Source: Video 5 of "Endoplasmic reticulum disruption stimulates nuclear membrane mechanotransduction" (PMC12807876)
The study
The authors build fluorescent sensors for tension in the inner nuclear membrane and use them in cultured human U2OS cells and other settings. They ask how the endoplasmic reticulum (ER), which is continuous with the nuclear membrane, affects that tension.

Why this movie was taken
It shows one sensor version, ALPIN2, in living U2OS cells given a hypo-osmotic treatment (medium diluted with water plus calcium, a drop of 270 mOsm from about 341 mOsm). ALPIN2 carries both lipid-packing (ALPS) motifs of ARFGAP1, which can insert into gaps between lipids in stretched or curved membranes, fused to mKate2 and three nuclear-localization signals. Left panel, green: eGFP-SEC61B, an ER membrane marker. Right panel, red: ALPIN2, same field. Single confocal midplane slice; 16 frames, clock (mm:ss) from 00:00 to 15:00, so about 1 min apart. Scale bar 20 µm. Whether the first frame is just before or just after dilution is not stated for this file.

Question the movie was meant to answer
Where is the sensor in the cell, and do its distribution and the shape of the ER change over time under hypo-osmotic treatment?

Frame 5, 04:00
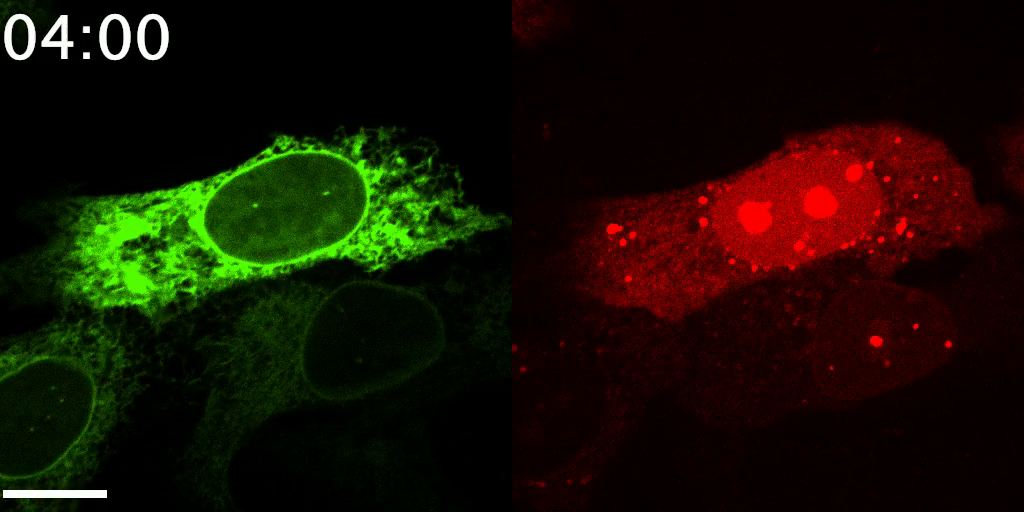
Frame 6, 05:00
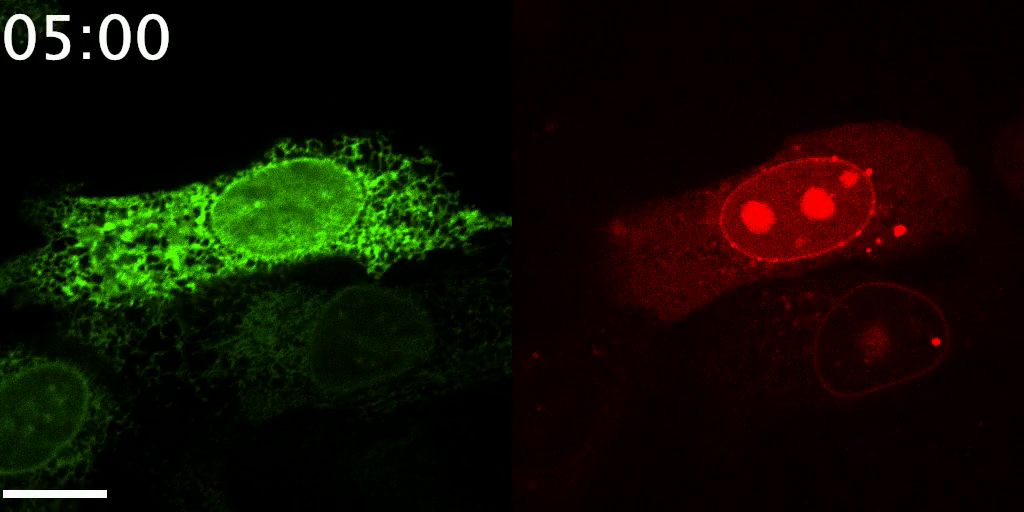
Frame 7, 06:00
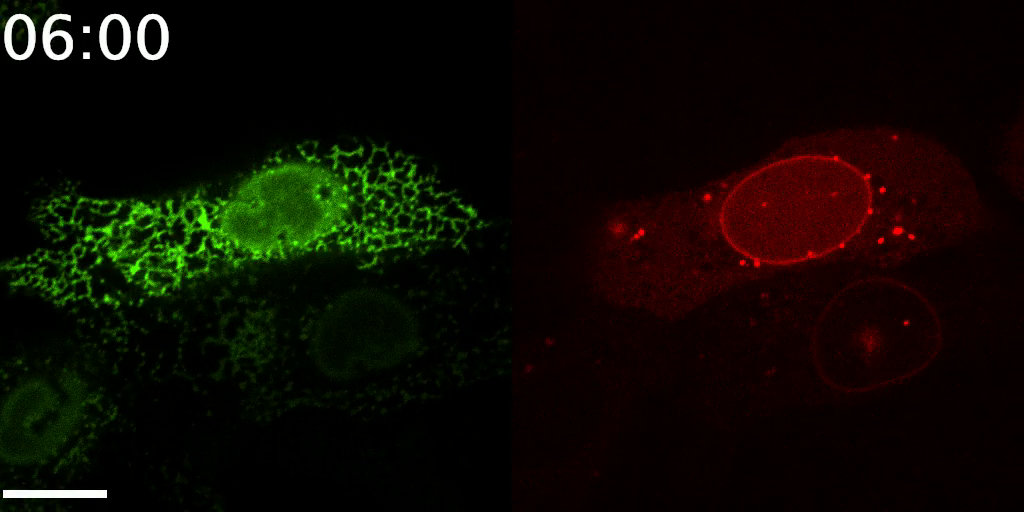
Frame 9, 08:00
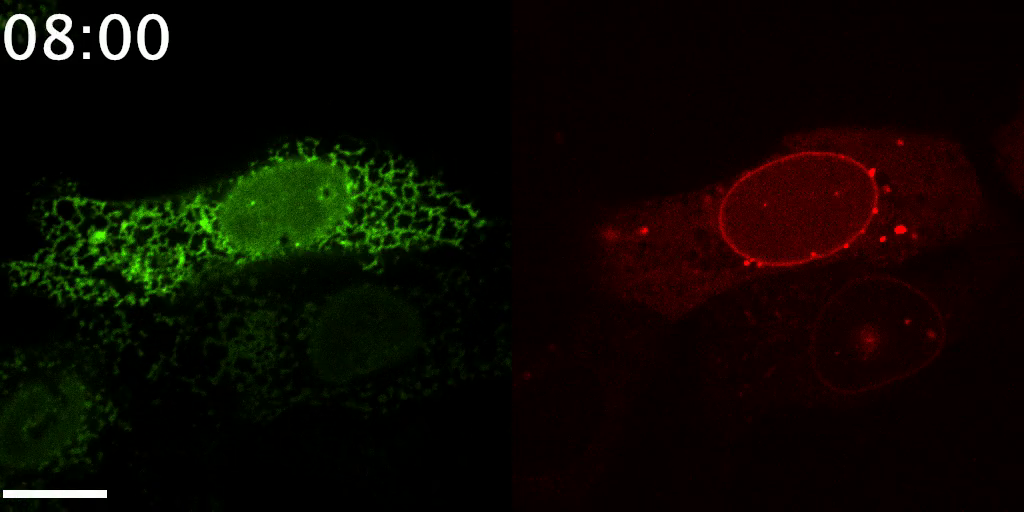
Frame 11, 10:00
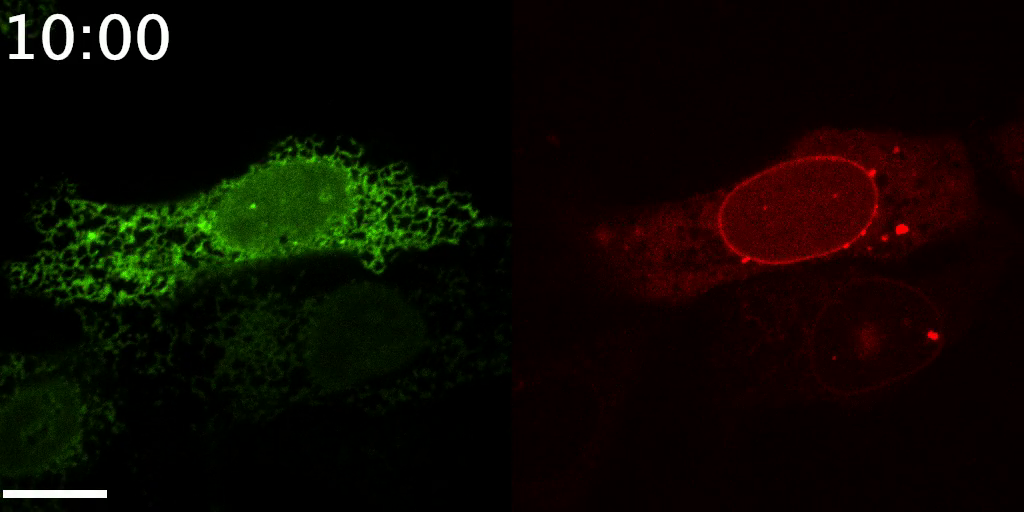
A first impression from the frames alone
Sensor recruitment runs ahead of visible nuclear expansion and outlasts it, so rim contrast and nuclear size follow a loop. Frames: at 05:00 the ALPIN2 rim is already sharp although the nuclear section looks slightly smaller than at 04:00. The section grows only afterwards, to 08:00. By 15:00 it is about 17% below that peak, and below its pre-shock size, yet a rim remains that was absent at 00:00-04:00. The same or smaller area therefore goes with different sensor binding before and after the shock. Inference: the nucleus may become taller or unfold before it widens; the membrane may stay chemically or structurally altered after it shrinks; or part of the recruitment may reflect diluted ions or added calcium acting on the sensor rather than stretch. The focus shift at 05:00 weakens the area comparison but does not explain new rims in two cells.

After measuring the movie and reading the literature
Tension sensor outlasts swelling; head start unproven
After dilution of the medium, a tension sensor stays on the nuclear edge even when a single optical slice of the nucleus looks smaller than at the start, but a slice is a poor measure of size here, and the authors' own 3D averages already show the sensor fading later than the swelling while giving no sign that it comes first.

A swelling nucleus must smooth its folds and spend spare membrane before its envelope is tense, so a tension sensor need not follow nuclear size. The first reader proposed that ALPIN2 runs ahead of expansion and outlasts it, in a loop. The needed test, rim contrast against 3D volume or surface in the same nucleus, cannot be run on these single-slice movies.

What is seen: in the bright cell, rim contrast jumps from 0.97 to 1.49 at 05:00, peaks at 2.41 at 08:00 and is 1.40 at 15:00. The section is 10% below baseline at 05:00 and 22% below at 15:00. Across three movies, all five nuclei gain rim contrast at 05:00; three of five read smaller then; all five end nominally below baseline with some rim, but only three clearly shrank after shock. A simulation shows my edge rule reads 7-8% too large once a rim exists, so the small sections are if anything understated.

What does not hold: a general loop or lead. In the bright cell, rim and section follow one line from 06:00 on (r=0.99) and peak together. The rim peaks before area in one of five nuclei, with it in one, and after it in three. The dim neighbour loses contrast at constant section.

Is section area a measure of size? Probably not. From 05:00 green and red show different heights in all three movies, and stacks were coarse. The authors' 3D volume rises to about 1.47 while these sections mostly look small, and their mean volume is still above baseline near 15 min when these sections read below it. The last point also weakens the movie's 'outlasts' evidence. A taller, narrower or unfolding nucleus remains possible.

The paper's Extended Data 2e supplies the better test for ALPIN1 (n=22): no visible sensor lead, and adsorption still about 1.08 when volume returns to 1.0 near 22 min (read by eye). cPla2 peaks after volume but falls with it. So persistence is already plotted in the source, though I found no passage analysing it.

Cause is untested. Calcium or ion effects are disfavoured. Falling nucleoplasm inflates the ratio but leaves a true peak. Slow unbinding and lost ER reserve both fit; the second is weakened because ER circularity declines at this dose in Fig. 1b and the bright cell's network recovers. ALPIN2 baseline binding may have been masked.

Single-nucleus plots of the authors' volume and lamin-normalised ALPIN data, with an ALPS-dead sensor and fast re-shrinking, would settle it. The lead is most likely a sectioning effect and the persistence is in the source figures, so interest is low.

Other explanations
(a) Slow desorption or relaxation lag, about 35%: the dim nucleus loses contrast at constant section (3.11 to 1.50) and ALPIN1 decays after volume. Untested: needs faster frames or rapid re-shrinking.
(b) Reserve lost to ER vesiculation, about 25%: calcium-driven vesiculation raises ALPIN1 in permeabilised cells without overt swelling, and ER circularity stays high in Extended Data 2e. Against: at the same 270 mOsm in Fig. 1b circularity declines towards baseline by 20 min, and the bright cell regains a connected-looking network by 14:00-15:00.
(c) Taller or unfolded nucleus before widening, about 20% as the main reason for the small section: untestable without z.
(d) Ion or calcium effect on the sensor, about 8%: vesicle Kd' 147 vs 133 nM at 0 and 20 uM calcium; ALPIN1 responds to polymer dilution in permeabilised cells. No ALPS-dead sensor in passages read.
(e) Ratio artefact: nucleoplasm falls from 158 to 60 grey levels and inflates the ratio. It is not the whole effect: 29 levels of rim excess remain at 15:00, and Lmnb1-normalised ALPIN2 rises about 3-fold. That same ALPIN2 curve is near 1.2 by 20 min, so the residue is small by then.
(f) Masked baseline: the authors report stronger baseline envelope binding for ALPIN2, so 'absent before' may partly mean hidden.

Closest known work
PMC12807876 (source, opened): nearest. Same cells and shock; Extended Data 2e holds the outlasting in 3D for ALPIN1 (n=22). What is left as new: only the single-slice ALPIN2 version in two nuclei, and the word 'loop'.
PMC11661296 (preprint, opened at keyword passages): cPla2 adsorption sometimes precedes ER fragmentation; a lead over the ER, not over nuclear size.
PMC12716060 (2025 review, opened at keyword passages): folds delay tension, ER and pores act as reserves, sensors may also respond to non-mechanical factors; no loop in the passages read.
PMC13530154 (amphipathic helix screen; abstract opening only): packing-defect helices at the inner nuclear membrane; no shock time-course there.
PMC9909316 (chondrocytes; abstract opening only): swelling and recovery differ in dynamics; no nuclear tension sensor.

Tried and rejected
First contour of the dim nucleus locked onto the wrong structure; recentred and checked by eye. My first statement that sections in other movies are not small at 05:00 is withdrawn: Video 4 is 3 SD low and the edge rule hides 7-8%. My first statement that volume leads in Extended Data 2e is softened to 'no lead visible'. Green outlines after frame 5 are used only to show a different section, not as nuclear size; several are tracker failures. Signed post-shock loop areas disagree: 0.16 bright, -0.03 dim, -0.08 Video 4, 0.53 and 0.36 Video 1; no general loop claimed. Lateral drift in the main movie and rim saturation (107-155 of 255) rejected.

